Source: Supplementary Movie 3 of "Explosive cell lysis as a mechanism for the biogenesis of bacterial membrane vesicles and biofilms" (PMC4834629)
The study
The authors film live biofilms of the rod-shaped bacterium Pseudomonas aeruginosa to find out where the DNA, proteins and membrane vesicles found outside the cells come from.

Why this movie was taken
Some cells in these biofilms are round instead of rod-shaped, and the authors wanted to know their membrane state. Strain PAK was grown as an interstitial biofilm, a thin layer between a coverslip and gellan-gum-solidified nutrient medium, for 4-6 h at 37 °C. No antibiotic or other treatment is mentioned for this movie. The medium contained ethidium homodimer-2 (EtHD-2), a red nucleic acid stain that cannot enter cells with intact membranes; it stains DNA outside cells and in cells with damaged membranes. Left panel: phase contrast. Right panel: EtHD-2 fluorescence (red), apparently of the same field. The first frame includes two round cells among the rods. Clock in min:s, 00:00 to 04:55, 60 frames (about 5 s apart). Scale bar 2 µm.

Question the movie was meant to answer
Are the membranes of the round cells intact or damaged, and does this change over time?

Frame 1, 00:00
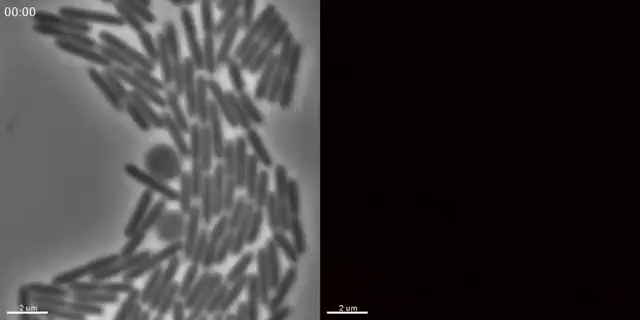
These Pseudomonas aeruginosa cells are spreading as a thin layer between glass and gellan-solidified medium, most of them rods packed side by side in aligned rafts. A rod keeps its shape because its peptidoglycan wall, between inner and outer membranes, resists turgor. Two cells at the raft's edge, one on either side of a protruding rod, have lost that shape and become spheres about 1.7 and 1.4 µm across, more than twice a rod's width. Rounding implies that the wall no longer constrains the envelope; with no drug reported, the cells' own wall-degrading enzymes are a plausible cause. In other P. aeruginosa biofilms, rounding before lysis has been tied to the endolysin Lys [PMC8131026]. Here the rounding itself happened before filming.

EtHD-2 tests whether the remaining membrane barrier holds: it should bind DNA and fluoresce only if it gets in or DNA gets out. At present neither spheres nor nearby rods show detectable signal, so both round cells appear to have membranes that exclude the dye. The only stain is very faint and at the field's margins, perhaps older extracellular DNA. The upper sphere is still phase-dark, consistent with retained dense cytoplasm. The lower one is paler, perhaps from dilution by swelling, partial loss of contents or a different focal height. A sphere already emptied of DNA would also stay dark, so later staining would be the stronger test.

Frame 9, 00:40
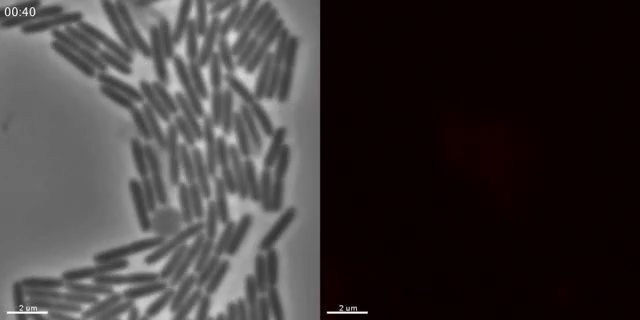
The upper round cell has lysed. It is still an intact-looking, phase-dark sphere at 00:25 and is gone by 00:30, leaving faint grey haze around its site. A faint, diffuse EtHD-2 signal lies there and over the neighbouring rods, clear by 00:35. The patch is wider than the cell was, which fits DNA spilling out between the rods better than dye slowly filling a persisting cell. A trace at 00:25, just above background, also spreads beyond the sphere, so it does not show the sphere filling with dye; the two channels may not have been exposed together. This sphere therefore probably held its DNA behind an intact membrane until it burst within about 5 s. Without a wall to bear turgor, the envelope probably ruptured abruptly.

The rods bordering the sphere, including the protruding one, barely moved from 00:00 to 00:25, then swung round by 00:30 and filled the vacated edge by 00:35. The burst therefore probably pushed them or freed space for them, although rods deeper in the raft were already rearranging, probably by type IV pilus-driven twitching. The paler lower sphere persists without detectable staining, so its membrane may still be intact.

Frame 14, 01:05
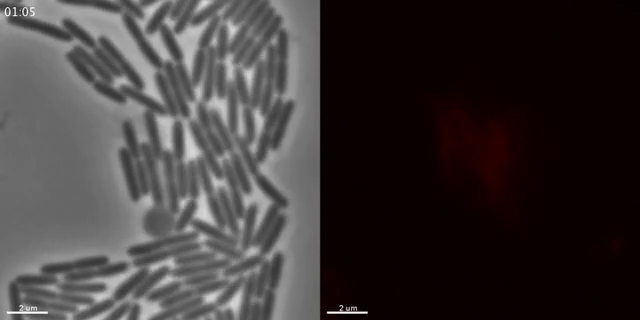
The DNA released by the lysed cell is becoming more strongly stained while staying largely where it was shed. EtHD-2 signal climbs steadily from 00:40 to 01:05, and the patch barely widens but resolves into brighter strands or lobes. With no second burst visible, the rise probably reflects dye continuing to bind as the chromosome unfolds and sheds packing proteins. Freely diffusing DNA should dim as it spread, so this DNA is probably long and entangled, held between glass and gellan.

Rods keep sliding and regrouping through this region, but none lights up as a rod-shaped cell, so their membranes appear intact and the signal extracellular. Their movement may comb the DNA into strands, though that is a guess.

The remaining sphere still excludes EtHD-2. It now looks darker and sharper-edged, which weakens the earlier suggestion that its paleness meant lost contents; a change in focal height or surrounding contact fits better.

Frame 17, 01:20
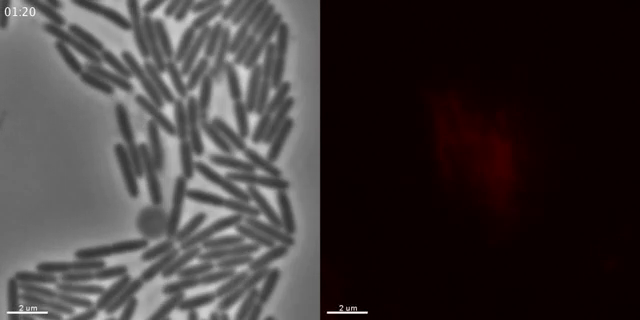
The rods are breaking their alignment and regrouping while the shed DNA stays largely in place. Over 15 s, rods in the middle of the raft slide past one another and swing from nearly parallel bundles into oblique, fanned groups, opening gaps. Reversible, uncoordinated movement like this fits twitching by type IV pili, though neighbours also push each other. The small bundle beside the remaining sphere hardly moves.

EtHD-2 signal brightens modestly, mostly in the lobe deeper in the raft, which shifts only slightly even though the rods there have been reshuffled. Most of the DNA is therefore not carried by individual cells and is probably a tangled mesh held between glass and gellan. The slight shift would allow some tugging by rods, but combing remains unproven. No rod-shaped outline has lit up, so staining still appears extracellular.

The second sphere remains round, phase-dark and unstained despite changing neighbours and adjacent DNA, so its membrane still appears to exclude the dye.

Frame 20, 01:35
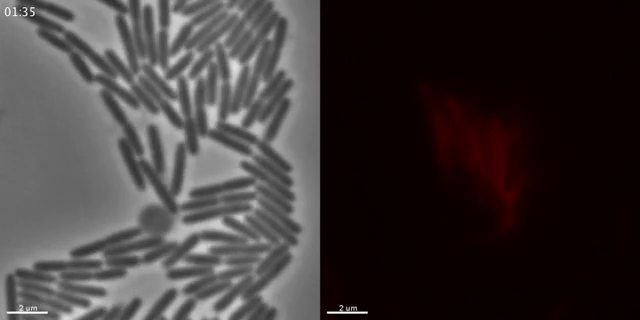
The released DNA is being drawn out into a longer, more threadlike network as rods pull apart around it. Between 01:20 and 01:30 rods leave the middle of the raft, opening a gap, and regroup into a parallel stack beside it, probably by twitching and mutual pushing. Over the same seconds the EtHD-2 patch sharpens into strands, extends toward the rods at the raft's open edge, and gains a bright kinked thread reaching the tips of the new stack. The gap itself is nearly unstained.

My earlier view that the DNA stays largely in place now needs softening: its bulk is anchored, but its ends and strands are reshaped along with the rods. Probably DNA adheres to cell surfaces or pili and is stretched, though continued unfolding and dye binding could also sharpen strands.

No rod is stained along its outline, and the second sphere, now touched by a swinging rod, remains round and unstained, so its membrane apparently still holds.

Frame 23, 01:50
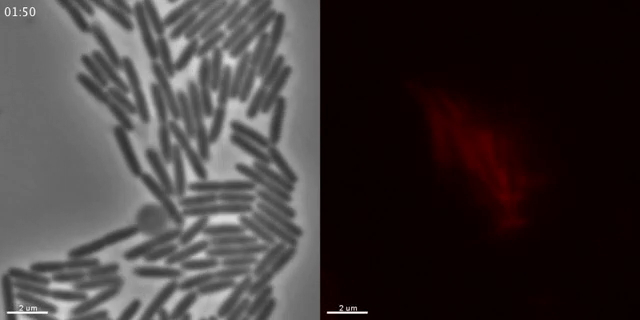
Rods are refilling the gap in the raft, and the released DNA is being pulled into line with them. Most movement comes after 01:40, when rods above the gap slide down beside one another and one swings obliquely across its edge. A small bundle at the open margin is displaced outward. Such quick, local, differently directed moves still fit twitching combined with pushing.

EtHD-2 strands follow this flow: the patch loses its inner upper corner, narrows into a slanted band running with the descending rods, and extends a faint tip toward the outgoing bundle. At its lower end, short crosswise threads appear beside the stacked rods and run roughly parallel to them. This strengthens the idea that moving cells stretch and comb the DNA, probably through contact or pilus binding, although unfolding may contribute.

No rod outline is stained. The second sphere stays round and excludes EtHD-2, even with stained DNA nearby, so its membrane still appears intact.

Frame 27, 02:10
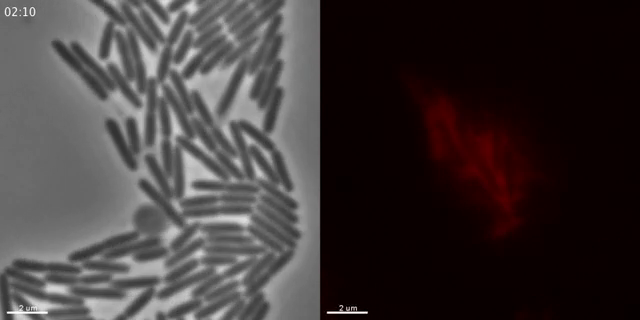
The rods keep reshaping the shed DNA, but its main mass holds its place. At the raft's open margin, a small bundle slides outward and its rods separate from those behind, leaving a gap by 02:05. The EtHD-2 strands bridge this gap: the outer lobe becomes denser there, and its faint tip lengthens toward the departing bundle. DNA is therefore probably tethered to those cells or their pili and paid out as they twitch away, though the bulk does not follow. Faint grey wisps in the gap may be other remains of the lysed cell.

Deeper in the raft, rods slide down to form a slanted fan that fills the earlier gap, while another opens behind them. The inner DNA becomes more divided into strands, and the crosswise threads at its lower end merge into an oblique foot, roughly parallel to rods there.

No rod outline is stained, and the second sphere still excludes the dye, its membrane apparently intact about 100 s after its counterpart burst.

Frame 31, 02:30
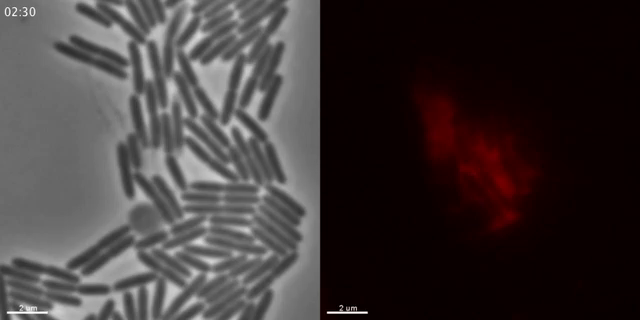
The shed DNA takes the form of the rods moving through it. By 02:15-02:20 the outer EtHD-2 lobe becomes a bright hairpin whose arms run along rods lying within the lobe and whose bend caps their outer ends. By 02:25 the outgoing bundle has pivoted away and the loop is already fading; by 02:30 the outermost rod has slid about 2 µm toward the second sphere, and the lobe is a compact, diffuse block on bare ground. The loop's collapse therefore goes with the loss of the rods that shaped it. Stretched strands may have recoiled elastically, or DNA may simply no longer be gathered along cell surfaces; a focus change could also blur it. A fainter tip still points outward, so the link to the bundle is uncertain.

Meanwhile rods slide down along the open margin and line up in columns, consistent with twitching. The inner DNA brightens into short, knotted strands and nearly separates from the outer block, probably sheared between differently moving rods. Faint wisps in the vacated margin partly overlap the outer block, so they may include DNA or other lysis remains, or tracks in the gellan.

The second sphere remains round and unstained, its membrane apparently intact.

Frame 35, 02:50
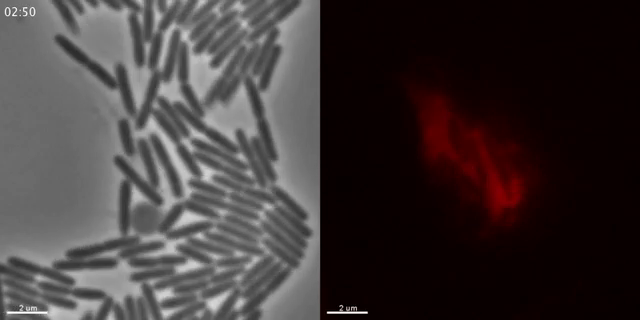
The shed DNA is being drawn into longer strands as rods push down into the gap beside them. By 02:40 obliquely descending rods have filled the space above the crosswise stack and tilted into line with it, while the open margin loosens and another gap opens deeper in the raft. Over the same seconds the short, knotted EtHD-2 strands become long, nearly parallel threads following these rods. The crosswise foot draws in, and a bright node forms where the descending rods meet the stack, then opens into a hook by 02:50. Probably the moving rods stretch and bunch adhering DNA; a brighter node need not mean more DNA.

The inner and outer DNA again form one continuous band, so my suggestion that shear was separating them looks wrong. The outgoing pair splits, one rod leaving, without obvious recoil of the outer DNA.

The second sphere, now flanked by an upright rod, still shows no clear staining, so its membrane apparently tolerates this jostling.

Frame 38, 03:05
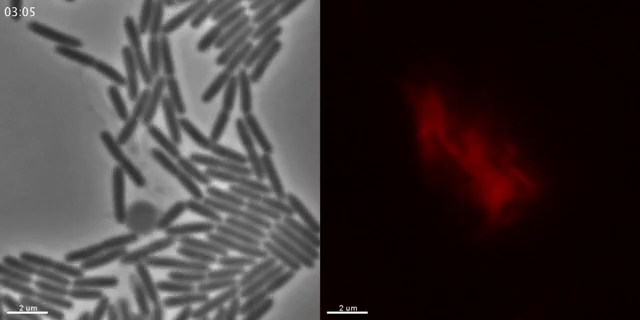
Rods are vacating the ground beside the second sphere, and the shed DNA shifts its strands with the rods it touches. From 02:50 to 03:00 one of the upright rods there backs out, swings over and joins a column at the open margin, while its neighbour tilts into the oblique fan. Such opposite moves by adjacent cells favour twitching over collective pushing.

The EtHD-2 hook opens and its free arm swings into a thread roughly parallel to the fanned rods, extending deeper into the raft. Meanwhile the long inner threads soften into a broader mass, probably because tension there relaxes as rods leave, though focus could contribute. The vacated gap holds faint grey wisps that only partly overlap stained DNA, so some may be other lysis remains or tracks in the gellan.

The sphere loses contact with the rod leaning on it yet stays round and unstained, so its membrane still appears to exclude the dye. No rod outline is stained.

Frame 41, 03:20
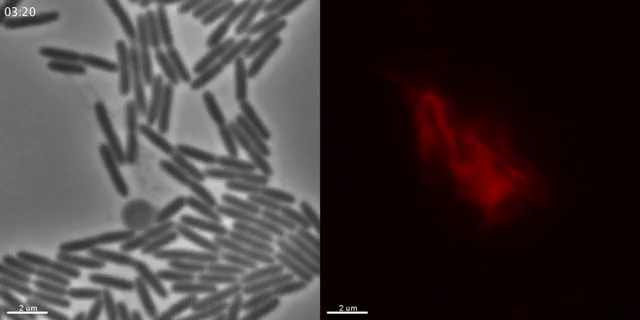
Rods moving into the outer DNA reshape it into a loop again. From 03:10 the compact outer block stops being bare ground: one of the two rods nearest the sphere slides about 1 µm up into it between 03:15 and 03:20, while a neighbour swings upright on its inner side. By 03:20 the block has become a bright EtHD-2 hairpin whose arms run along these two cells and whose bend lies just beyond their leading ends. This is as expected if DNA adheres to the cells or is pushed aside and gathered along them, so the loop need not mean that the outgoing group is pulling it out.

That group does have its own link. A short rod slips outward to join it from 03:10, the group moves farther away, and a faint EtHD-2 tip gradually lengthens and brightens toward it, as a tether would. Faint phase wisps line up with this tip, so these at least probably include DNA or attached lysis remains. The inner mass hardly shifts.

The sphere, released by its upright neighbour, stays round and unstained, its membrane apparently still intact.

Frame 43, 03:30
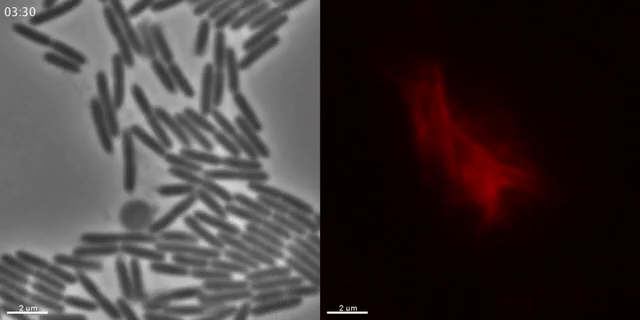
The rods' back-and-forth movement now redirects the shed DNA. At the open margin, two rods slide up and away from the second sphere, mostly after 03:25, while their upright neighbour moves about 1.4 µm toward it. Such adjacent opposite moves again favour twitching. The EtHD-2 hairpin first lengthens in the same direction as the ascending rods, then by 03:30 its bend gives way to nearly straight strands ending in a sharp tip alongside margin rods. Probably adhering cells draw or push the loop out, though a focus change could hide part of it. Meanwhile the faint extension toward the still-departing group keeps its staining, so that tether probably still holds.

Deeper in the raft, rods swing down into an oblique fan and refill the gap. The inner DNA stays anchored, linked to the outer strands by a taut thread roughly parallel to these rods.

The sphere, nearly touched by the descending rod, remains round and unstained, its membrane apparently intact. A faint knob has appeared on its shoulder by 03:30, just where a rod's tip lay at 03:25; it may be a small bleb or adhering debris.

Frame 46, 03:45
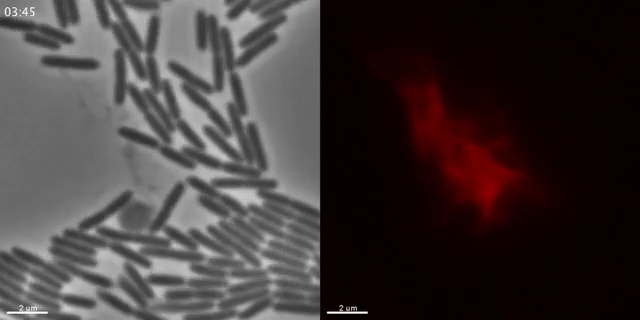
The second sphere is pressed by a moving rod and yields without bursting. At 03:35 the descending rod's tip meets it and its outline looks flattened there, though overlap in projection could add to this. By 03:40 the rod has slipped around its outer side and the outline is nearly round again, while a rod on the other side tilts upright. A soft envelope around a sealed cell would behave this way; in another movie of this study, a persistent round cell is squeezed into angular shapes and rounds up again. A knob about 0.4 µm wide is now plain on the sphere's shoulder, perhaps a membrane bleb or attached debris. A faint stained strand reaches the sphere's flank, but its interior stays dimmer than the DNA haze around it, so its membrane apparently still excludes the dye.

The shed DNA loosens as rods leave it: the taut EtHD-2 strands soften into a broader band, the sharp outer tip blunts, and the inner crosswise threads shorten into a dense mass, although defocus could add to the blur. Stained DNA and faint phase threads remain on ground the rods have vacated beside the sphere, so part of the mesh is probably anchored to glass or gellan rather than to cells. At the open margin a rod swings outward and lies beside the departing group by 03:45, and the faint EtHD-2 extension toward that group strengthens.

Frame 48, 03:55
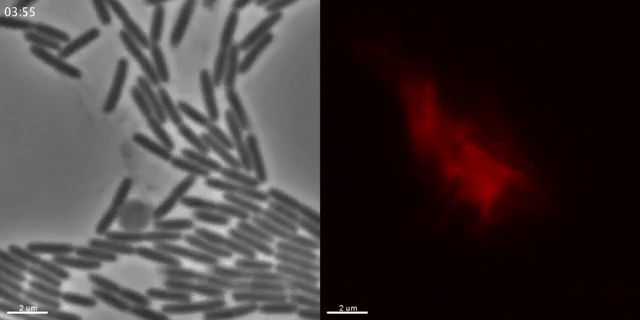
The shed DNA is being stretched outward once more while its inner mass stays put. Rods in the outgoing group pivot apart by 03:55, and the rod at the margin of the column swings away from its neighbours to stand alone in the open space, probably by twitching. The faint EtHD-2 extension lengthens and narrows toward the group, so that tether still seems to hold. The inner mass becomes denser and more sharply angular, with faint threads fanning from its lower edge, perhaps because rods settling into the gap beside it gather the strands; better focus could also contribute.

A grey body about 0.5 µm wide on the vacated ground is now clearer. It borders stained DNA and, allowing for the slow drift of the whole field, lies within roughly half a micrometre of where the first sphere burst. It is therefore probably a remnant of that cell, possibly membranous, though phase contrast cannot show its composition.

The rod outside the second sphere swings upright against it, and a short rod settles on the other side. The sphere keeps its size and shows no distinct staining, so its membrane apparently holds.

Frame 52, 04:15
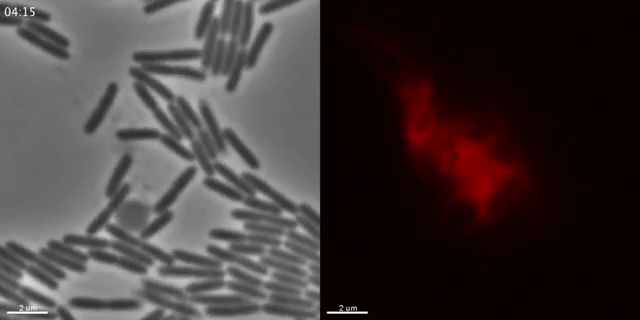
The raft's rods sort themselves into new groups while most of the shed DNA stays behind, showing how firmly it is anchored. Rods at the far end part from the rest by 04:00, mill about, then pack into a side-by-side block by 04:15, leaving a slim chain of rods linked to the raft. This fast regrouping again fits twitching, with side-to-side contact aligning the cells.

Much of the inner EtHD-2 mass now lies over ground almost free of rods, so glass, gellan or its own entanglement probably holds it. Its straight edges turn ragged and lobed and a small unstained hole opens, perhaps as tension from departing cells eases. The lone rod slides about 1 µm across the outer lobe, which curls into a hook nearby, while the outermost strand thins to a filament still reaching toward the outgoing group.

A newly arrived rod slides along the one beside the second sphere. The sphere keeps its size and remains without distinct staining, so its membrane apparently holds.

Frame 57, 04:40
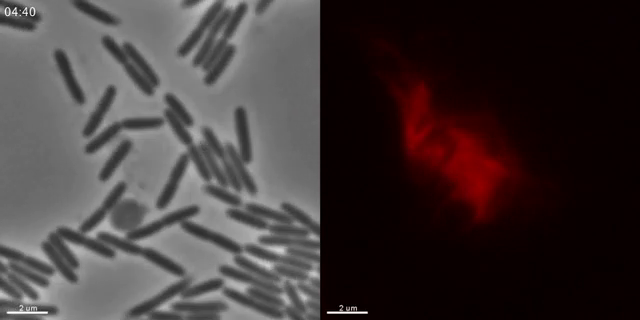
The raft is breaking into small, independently moving groups, while the shed DNA stays anchored. By 04:25 the rods bridging to the far block swing into line with it and the chain parts; the block withdraws and a pair slides off separately by 04:40. One rod from the outgoing group instead turns back toward the DNA. Separation and reversal of this kind fit twitching, since pushing alone would not pull cells apart into open space.

As that rod returns, the outermost EtHD-2 filament softens, broadens and shortens slightly, probably because the tether slackens, though focus could contribute. Two rods meet end to end in a V on the outer lobe, and the EtHD-2 hook opens into a similar angle along them, again suggesting adhesion. The inner mass barely moves.

A long rod replaces the short one beside the second sphere, which remains round and without distinct staining about four minutes after its counterpart burst. Its membrane apparently still holds, so rounding need not mean imminent lysis.

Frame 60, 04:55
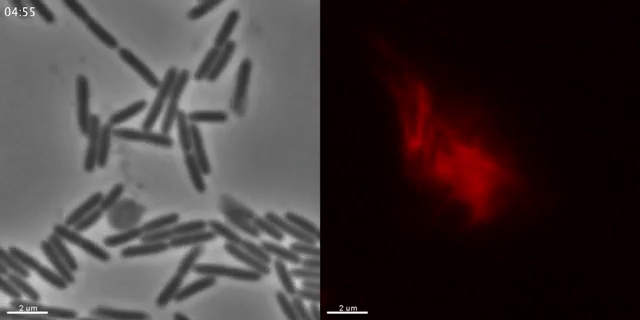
The rods end the movie still regrouping, and the shed DNA changes shape only where cells touch it. By 04:50 the slanted group beside the inner DNA has split, some rods joining the raft and others drawing back. Rods from the far block turn around and slide in among them by 04:55, a reversal that fits twitching. The two rods forming the V swing upright side by side, and the EtHD-2 strands along them narrow into a hairpin with nearly parallel arms, again suggesting adhesion. The inner mass stays over largely bare ground, probably held by glass, gellan or entanglement.

A smeared grey cell at the raft's edge shows no matching EtHD-2 signal, so fast movement or tilting out of focus is likelier than lysis.

The second sphere remains nearly round over four minutes after its counterpart burst, still with a small knob on its shoulder that may be a bleb or attached debris. Its interior is dimmer than the stained haze around it, so it stands out as a shadow. Both spheres initially excluded the dye, but only one lysed; the survivor's membrane appears intact, provided it still contains DNA.

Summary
*Pseudomonas aeruginosa* rods keep their shape because a cell wall resists turgor. Two cells at the raft's edge had already become spheres by 00:00, probably because their walls were weakened. One was still a phase-dark sphere at 00:25 and gone by 00:30, when faint, diffuse EtHD-2 signal lay around its site. It had probably burst and shed its DNA among the rods, and the rods beside it, nearly still until then, swung into the space.

Staining then rose steadily to the end, about sixfold between 01:05 and 04:55 as displayed, and resolved into strands, probably as the DNA unfolded and bound more dye. From 01:20 the rods slid apart, reversed and regrouped, probably by twitching with type IV pili. From 01:35 they drew the DNA into threads, and later into hairpins that ran along rods within it (02:20, 03:20, 04:55) and faded when rods left (02:30, 03:45). The inner mass stayed put even after most rods left it (04:15-04:55), so it is probably anchored or entangled. The second sphere stayed nearly round and without distinct staining to 04:55, despite repeated contact with rods, one of which seemed to dent it briefly at 03:35.

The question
The movie answers this partly. Both round cells appear to have membranes that exclude EtHD-2 at 00:00. For the first, this changes: it shows no filling with dye through 00:25 and is gone by 00:30 with stained DNA outside, so its membrane probably held until abrupt failure. The DNA released shows that it was not an empty shell. A trace of signal at 00:25 spread beyond the cell, so no stained, still-round stage was seen, but the 5 s interval could miss a brief one.

The second sphere shows no distinct staining to 04:55; its interior stays dimmer than the stained haze around it, so its membrane is apparently intact. That is less certain, because a sphere without DNA would also stay dark. Two cells cannot give a frequency.

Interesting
1. Shed DNA is shaped by the rods that touch it: hairpins form along rods inside the outer lobe and fade when they leave, and a faint strand lengthens toward a departing group (03:10-03:55). It may be an elastic mesh that links cells mechanically, or it may simply be pushed aside and gathered along cell surfaces. The match with rods is clear; elasticity is a guess. Test with z-stacks, pilus mutants and added DNase.

2. One sphere burst while the other persisted for over four minutes, tolerating a rod tip and carrying a 0.4 µm knob from 03:30, perhaps a bleb or debris. Survivors may retain more wall, have lower turgor or be at another stage; whether they can recover is unknown. The difference in fate is clear, the cause a guess. Test with longer movies, a wall label, a membrane-permeant DNA stain and osmotic shifts.

3. Faint phase wisps and a grey body about 0.5 µm wide appear on vacated ground near the DNA (clearest at 03:45-03:55). The body lies close to where the first sphere burst, so it is probably a remnant of that cell; the wisps could be membrane remains, DNA with attached debris, or tracks in the gellan. A membrane dye imaged alongside EtHD-2 would separate membrane from DNA; unstained wisps along rod paths would favour tracks.

